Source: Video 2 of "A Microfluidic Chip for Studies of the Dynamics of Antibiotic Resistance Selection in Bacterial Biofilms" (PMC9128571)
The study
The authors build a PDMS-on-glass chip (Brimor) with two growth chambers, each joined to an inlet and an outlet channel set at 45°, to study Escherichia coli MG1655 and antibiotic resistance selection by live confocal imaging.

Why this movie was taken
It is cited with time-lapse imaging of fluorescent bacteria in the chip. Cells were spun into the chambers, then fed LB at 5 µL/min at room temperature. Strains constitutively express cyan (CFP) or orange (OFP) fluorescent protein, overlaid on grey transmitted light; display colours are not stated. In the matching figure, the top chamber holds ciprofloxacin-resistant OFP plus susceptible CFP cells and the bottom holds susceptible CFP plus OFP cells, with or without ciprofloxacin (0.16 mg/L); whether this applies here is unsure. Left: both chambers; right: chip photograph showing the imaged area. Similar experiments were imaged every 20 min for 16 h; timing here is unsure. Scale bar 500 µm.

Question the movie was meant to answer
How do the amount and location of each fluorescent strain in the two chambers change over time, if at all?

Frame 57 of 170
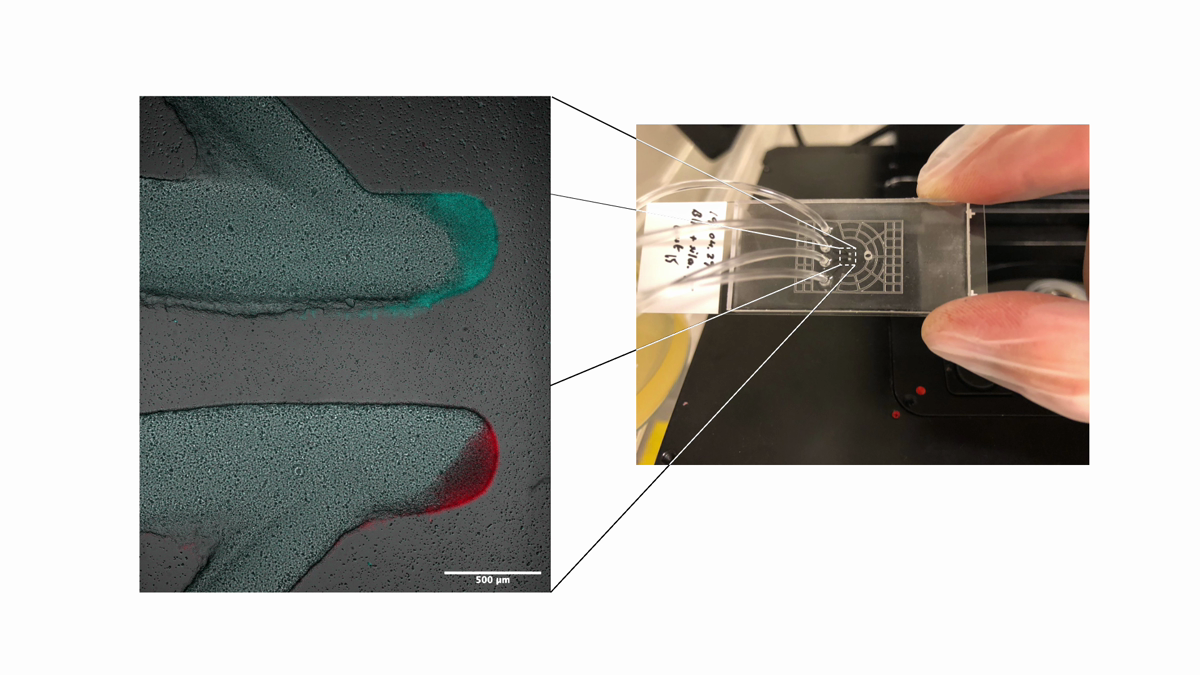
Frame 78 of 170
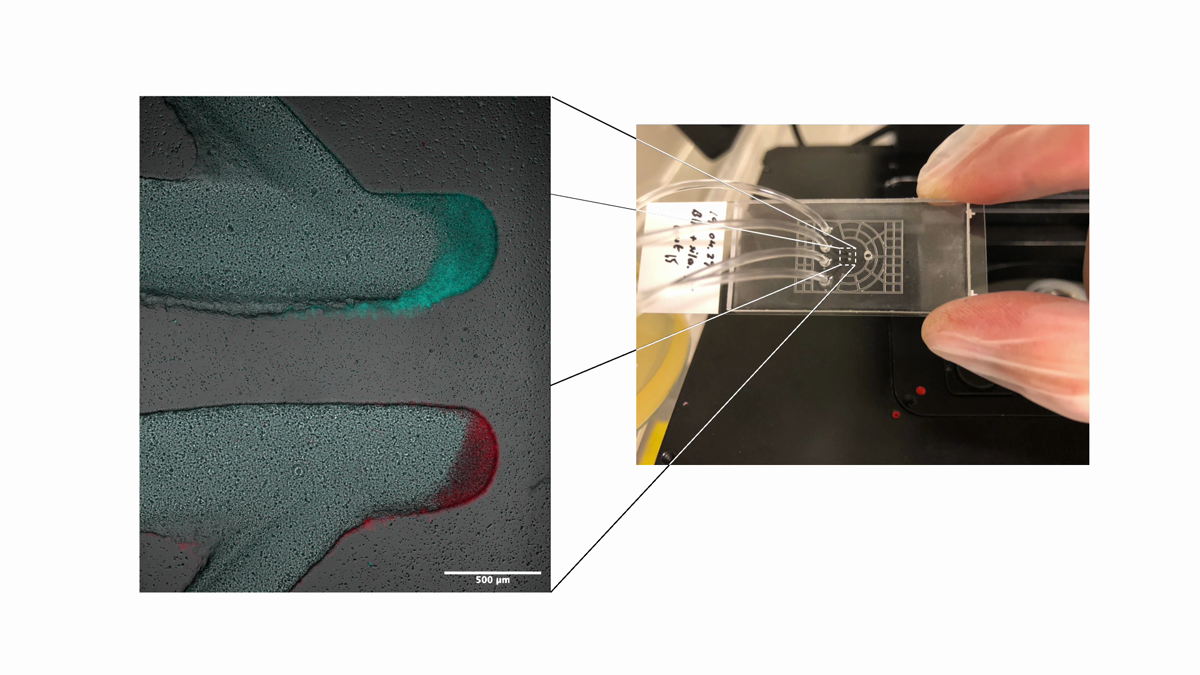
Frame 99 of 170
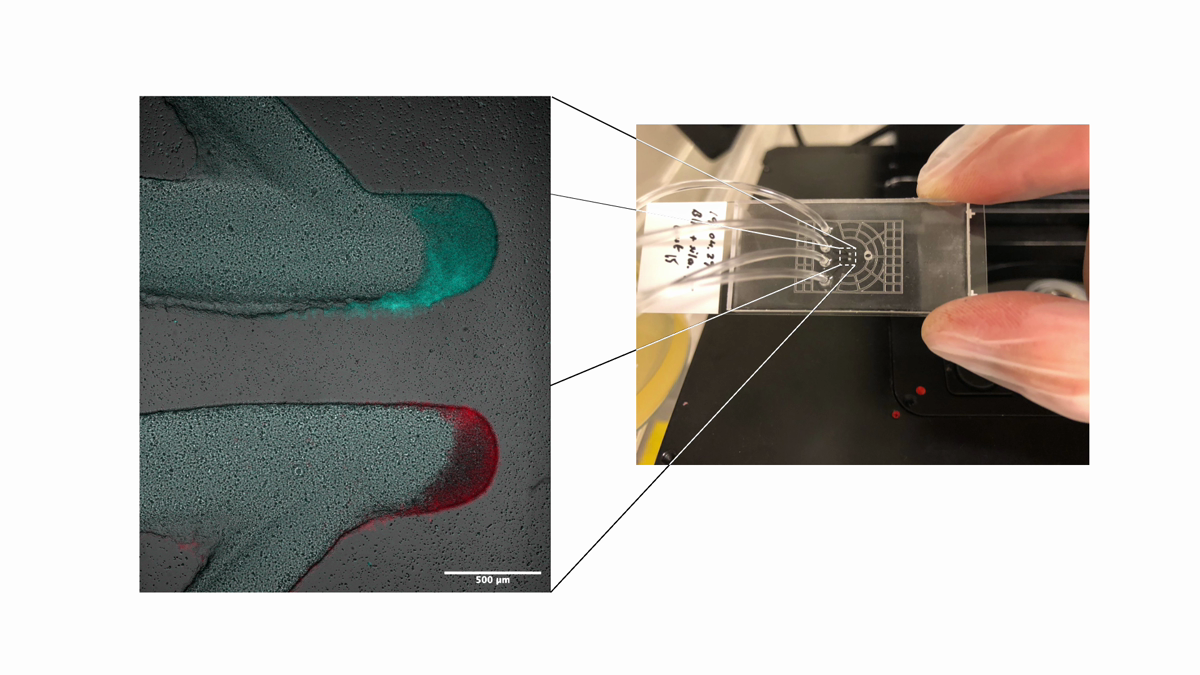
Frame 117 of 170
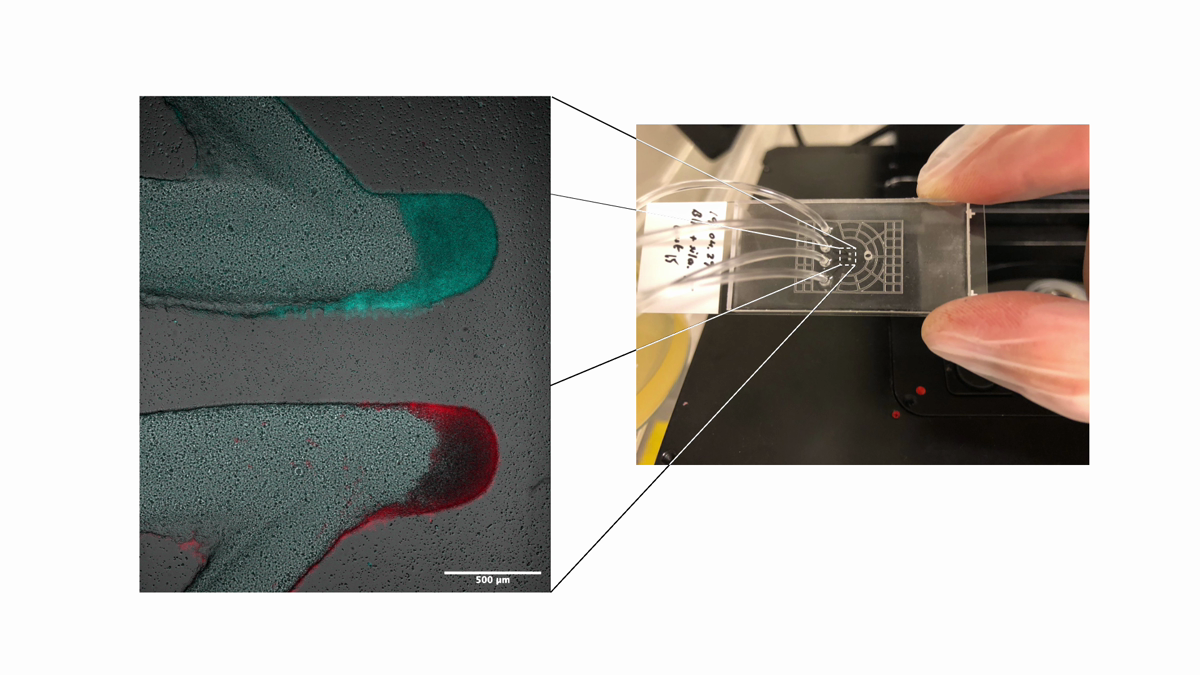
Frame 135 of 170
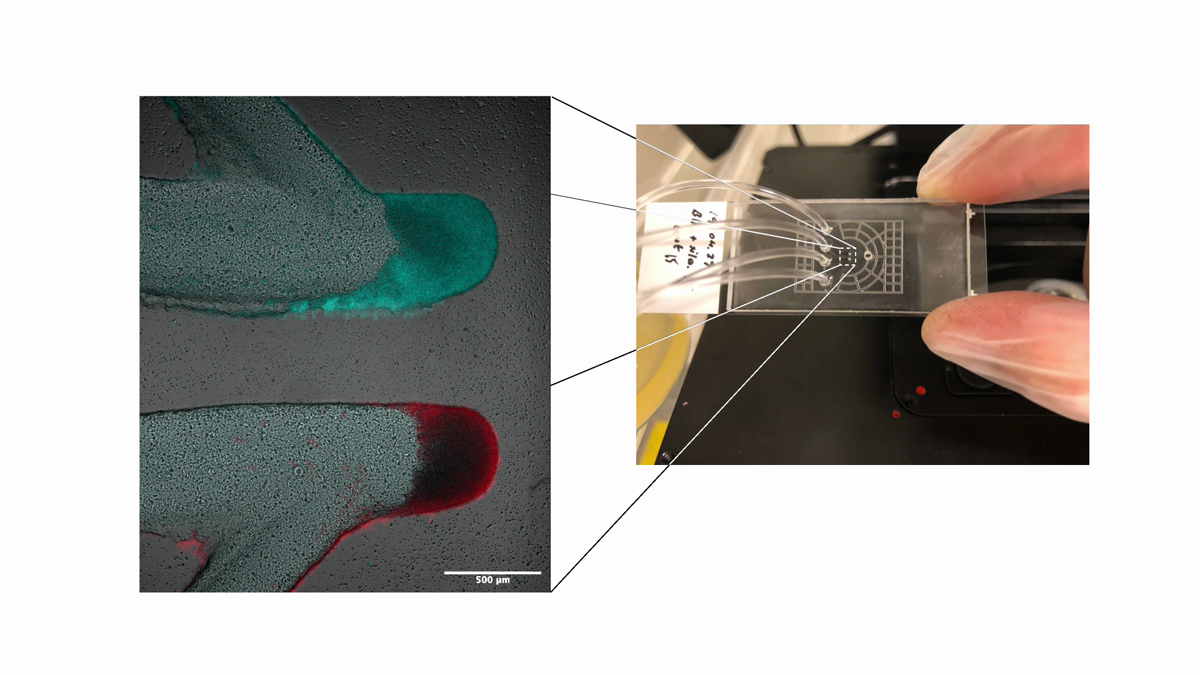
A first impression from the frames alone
The two plugs have opposite brightness polarity: CFP brightest toward the medium, OFP brightest at the wall. Seen: at frames 63-130 CFP is brightest at its leading lower-wall biomass and dimmer at the end wall, whereas OFP is brightest at walls and dim toward much of its front. The chambers share a chip and have near-mirror geometry, so one common nutrient or oxygen gradient does not readily give opposite patterns. Inference: the reporters may differ in maturation time or in oxygen or pH sensitivity, or the strains may differ in growth or packing. If the reporters are the cause, fluorescence cannot be used directly to compare strain abundance in dense biofilm, which matters for selection assays.

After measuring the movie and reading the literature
Red biofilm dims inside, cyan biofilm stays lit
In one movie of two bacterial plugs side by side, the red-labelled plug glows along its walls and is dim inside while the cyan-labelled plug stays lit throughout, possibly because the red protein needs more oxygen to become fluorescent, though the movie cannot test that.

No test in this movie can separate reporter, strain and chamber: there is one red plug and one cyan plug, no swap, no oxygen map and no biomass stain. What follows is a pattern that is seen and a cause that is not tested.

The first reader saw opposite brightness patterns. The red (OFP) half holds. Over the named interval its medium-facing front is brighter than its end wall in 0 of 16 images and its core in 0 of 6 measurable images; by the last image the core is a quarter of the end wall. The cyan (CFP) plug is not the reverse. Its front beats its end wall in 7 of 16 images and 0 of 9 later ones. Its brightest zone is the straight wall away from the outlet, in 16 of 16. The chambers are mirror images, and the red plug is also bright at the matching wall, above its end wall in 10 of 12 images, though in only 2 of 9 later. The likeness stops there: the cyan outlet-side wall exceeds its core in only 2 of 16.

What survives is a difference of degree. Relative to its end wall, the cyan plug is brighter than the red at the front in 16 of 16 images and in the core in 6 of 6. It survives size matching and gamma changes. The red core is also less dense, which explains part of its dimness, but its signal falls below its density in 4 of 4 images checked.

I favour unequal oxygen need, at about 45%. The paper names ECFP and dTomato. DsRed-type proteins need two oxidation steps and GFP one; dTomato's family is established knowledge. E. coli MG1655 biofilms in PDMS channels show wall-bright GFP matching measured oxygen, with mCherry failing sooner. In Figure 2B one mixed chamber has a red rim and cyan interior, but the other is red through most of its plug, perhaps clipped. The dim red front beside fresh medium also needs more, such as young, unripened cells. Packing or strain differences remain open.

None of the 4 other movies shows fluorescence. The authors note unequal signals and bright outer edges, and correct selection with a marker control and plating; I found no reporter profile in the figures opened. The warning about fluorescence in dense biofilm is sound but published, so this is a possible new example of a known effect.

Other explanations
1. Chamber, strain, flow or packing differences (about 20%). For: one plug per reporter, no swap; the OFP core is less dense than its end wall (density ratio 0.63-0.83) while the CFP core is denser (1.35-1.61). Against: OFP falls further than density in 4 of 4 images; contrast persists at matched plug area.
2. Slow red maturation plus growth at the front, without oxygen limitation (about 20%). For: the OFP front is dim in 16 of 16, though it meets the medium. Against: thin OFP films on the outlet wall are bright, and the older core stays dim late.
3. Optical attenuation in dense biomass (about 10%). For: low-aperture single plane, very dark plugs. Against: 405 nm for CFP should be attenuated at least as much as 488 nm (inference), yet the darker CFP plug keeps a bright core.
4. Display artefact from colour merging or scaling (about 5%). For: settings unknown, and loss of grey makes the OFP core look blacker. Against: contrast survives colour differencing, no clipping in the frames checked, gamma 0.5-2.

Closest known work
PMC6037777 (passages opened) is the nearest. Same: E. coli MG1655, PDMS, wall-bright fluorescence matching measured oxygen, red (mCherry) failing before GFP in parallel channels, and the warning that fluorescence is not biomass. Differs: straight through channels, GFP/mCherry. What is left as new is only the ECFP/dTomato pair in a dead-end chamber, without an oxygen measurement.
PMC3796512 (passages opened): two-step DsRed/mCherry versus one-step GFP maturation in E. coli; no biofilm map.
PMC10623331 (not opened, abstract only): GFP-type reporters are unsuitable without oxygen.

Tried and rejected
CFP brightest toward the medium: front above end wall in only 7 of 16 images. Both plugs equally wall-bright, my own first reading: narrowed, since the CFP outlet-side wall exceeds its core in only 2 of 16. Density alone: explains part of the OFP core, not all. Global focus or gain drift, clipping and plug-size mismatch: rejected. Mirror-map correlation between chambers was unstable (about -0.3 to 0.6) and is not used. An early saturation count included white page background and was discarded.

